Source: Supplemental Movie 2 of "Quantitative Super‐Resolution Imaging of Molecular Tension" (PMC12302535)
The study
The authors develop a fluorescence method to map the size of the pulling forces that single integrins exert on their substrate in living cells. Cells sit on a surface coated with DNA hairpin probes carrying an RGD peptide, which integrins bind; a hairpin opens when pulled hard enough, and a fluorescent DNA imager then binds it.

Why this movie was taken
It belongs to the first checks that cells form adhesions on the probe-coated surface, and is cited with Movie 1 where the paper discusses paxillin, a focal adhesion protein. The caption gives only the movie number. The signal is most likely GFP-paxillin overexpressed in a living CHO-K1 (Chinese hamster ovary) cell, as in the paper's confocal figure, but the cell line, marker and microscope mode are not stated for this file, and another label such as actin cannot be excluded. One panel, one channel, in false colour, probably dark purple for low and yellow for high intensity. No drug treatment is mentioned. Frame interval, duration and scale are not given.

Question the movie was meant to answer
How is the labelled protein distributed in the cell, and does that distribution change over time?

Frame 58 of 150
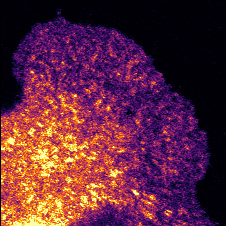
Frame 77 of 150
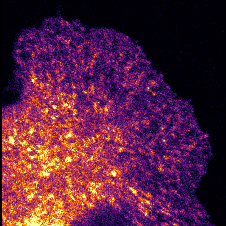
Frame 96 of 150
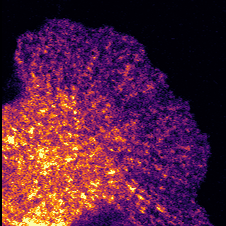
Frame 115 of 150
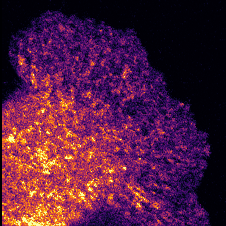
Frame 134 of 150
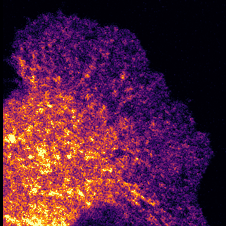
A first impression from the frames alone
The side lobe's texture changes from grainy with dark gaps to a fan of radial striations. Seen: through about frame 47 the side lobe holds irregular grains and dark gaps with little orientation. From about 60 to 77, and most clearly at 86, 115 and 145 to 150, short fine dashes point toward the margin and change angle around the lobe. The outer margin is nearly still through most of this. Inference: an initially branched or disordered network may be reorganising into radial bundles, or rows of small adhesions may be aligning along flow, once spreading stops. Horizontal scan noise could imitate some dashes, but not a fan whose angle follows the lobe. The notes describe inward flow but not this ordering.

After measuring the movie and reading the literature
Small adhesions line up when spreading stalls
In one side lobe of one living hamster cell, the small spots of (most likely) paxillin change from a nearly random scatter to a weak fan of short rows pointing at the edge, soon after the lobe stops advancing.

Two limits come first: this is one lobe of one cell, and my tests of the proposed cause failed. Across 16 sectors, gain in order does not follow gain in inward speed, and bin-to-bin changes in the two are unrelated. No actin or myosin label, drug or second cell was available.

The movie shows the edge of a spreading CHO-K1 cell. The supplement describes paired confocal imaging of paxillin and tension every 10 s for 25 min, fitting 150 frames, and Movie 1 shows the same outline in tension. Movie 2 is therefore very probably GFP-paxillin, though the file itself is unlabelled.

The texture change is real but modest. A noise-cancelling orientation measure gives radial order of 0.08-0.10 in the lobe up to frame 54 and 0.19-0.25 afterwards, while the body does not rise. The change point is frame 56 (52-59), and the rise persists in ground the lobe covered from the start. Order rises in 11 of 12 fine lobe tiles, against 8 of 12 in the top fan, but only 6 of 8 coarse lobe sectors. Dash angle follows the lobe, -31 to +29 degrees. Local coherence measured without any axis rises clearly on one tile grid (12 of 14) and not on a shifted one (8 of 12). The upper sector begins ordered, loses order and regains it.

Drift correction makes image sharpness cycle, but blur-matched frames and simulated blur exclude this as the cause. The strong fan in averaged images is partly motion smear.

The lobe advances until about frame 35, plateaus, then slowly retreats. Inward sliding speeds up in 8 of 8 lobe sectors. Tension signal doubles in the lobe but not the top fan, starting before the ordering. The broad reading, small adhesions forming rows along the flow axis as a lamellipodium becomes a lamella, fits the timing. Whether flow aligns them, or new actin bundles do, is untested or unsupported here.

The paper states that paxillin puncta lie along actin filaments and move rearward, and its panels show the radial stripes, not their appearance over time. The nearest opened study, PMC2535565, describes paxillin adhesions, the flow transition and 0.15 um/min sliding in spreading cells. What remains is a timed ordering in a single lobe: a new case of a known process, of low interest until repeated.

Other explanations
1) Radial actin bundles form in the lobe and template the adhesions (about 25% as the prime cause; compatible with the broad reading). For: the paper places paxillin 'along polymerizing actin filaments'; order does not track local speed. Against: nothing measured; actin not imaged.
2) Chance rearrangement of a small number of slowly moving spots in one lobe (about 10%). For: one lobe, grid-dependent coherence, 5 of 8 top sectors also rise. Against: sharp change point, order then held for about 90 frames, 11 of 12 fine tiles.
3) Interpolation blur or scan lines (under 5%). For: blur is real and cyclic. Against: matched-blur frames, simulation, angle following the lobe.
4) Motion smear along flow (under 5% for the measurement). It does exaggerate the fan in long averages. Against: frame lags 1 and 2 give the same rise.
5) Lobe geometry or the filled notch (under 5%). Against: original-footprint and centre-search tests.
6) Fading signal. Paxillin mean falls 63 to 51 in the lobe, but the body gains no order and the estimate cancels independent noise. Unlikely.

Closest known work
Nearest: PMC2535565 (opened). YFP-paxillin in spreading REF-52 cells: adhesions form as the edge advances, mark the change from fast lamellipodial to slow lamellar flow, and slide at 0.15 um/min, close to the late speed here. Left as new: only a timed rise in orientation order of small adhesions across a stalled lobe, in one CHO-K1 cell on DNA-hairpin RGD probes.
PMC12642665 (opened; preprint): retrograde flow drives centripetal growth of nascent adhesions, and rising flow with edge retraction tugs them inward. Same proposed mechanism; single-adhesion scale.
PMC4167701 (opened): adhesion maturation linked to lamellipodium protrusion-retraction cycles; integrin label, filopodial adhesions.
PMC6432717 (opened): circular-to-radial actin transition in confined cells over hours; no flow-timed adhesion order in small lobes.
PMC8007706 (opened): beta3 integrin adhesions sliding inward, wild type about 0.21 um/min.
PMC10355215, PMC5725580, PMC9719539: seen in search only, not opened.

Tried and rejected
Flow speed as local cause of order: no relation across sectors or in bin-to-bin changes. Paxillin slipping over static tension: withdrawn, fixed pattern in that channel. Axis-free coherence as sole proof: depends on grid placement. Cross-correlation peak shape: too coarse for a trend in some sectors, for example lobe lower sector flat at 1.4-1.7. Long averages: smeared by flow. Tension-paxillin correlation in the lobe is genuine (0.36-0.49, shifted null near 0) but does not rise with order. The first top-fan coherence test returned NaN and was rerun: 13 of 17, p=0.16, and 8 of 17, p=0.75, by grid.

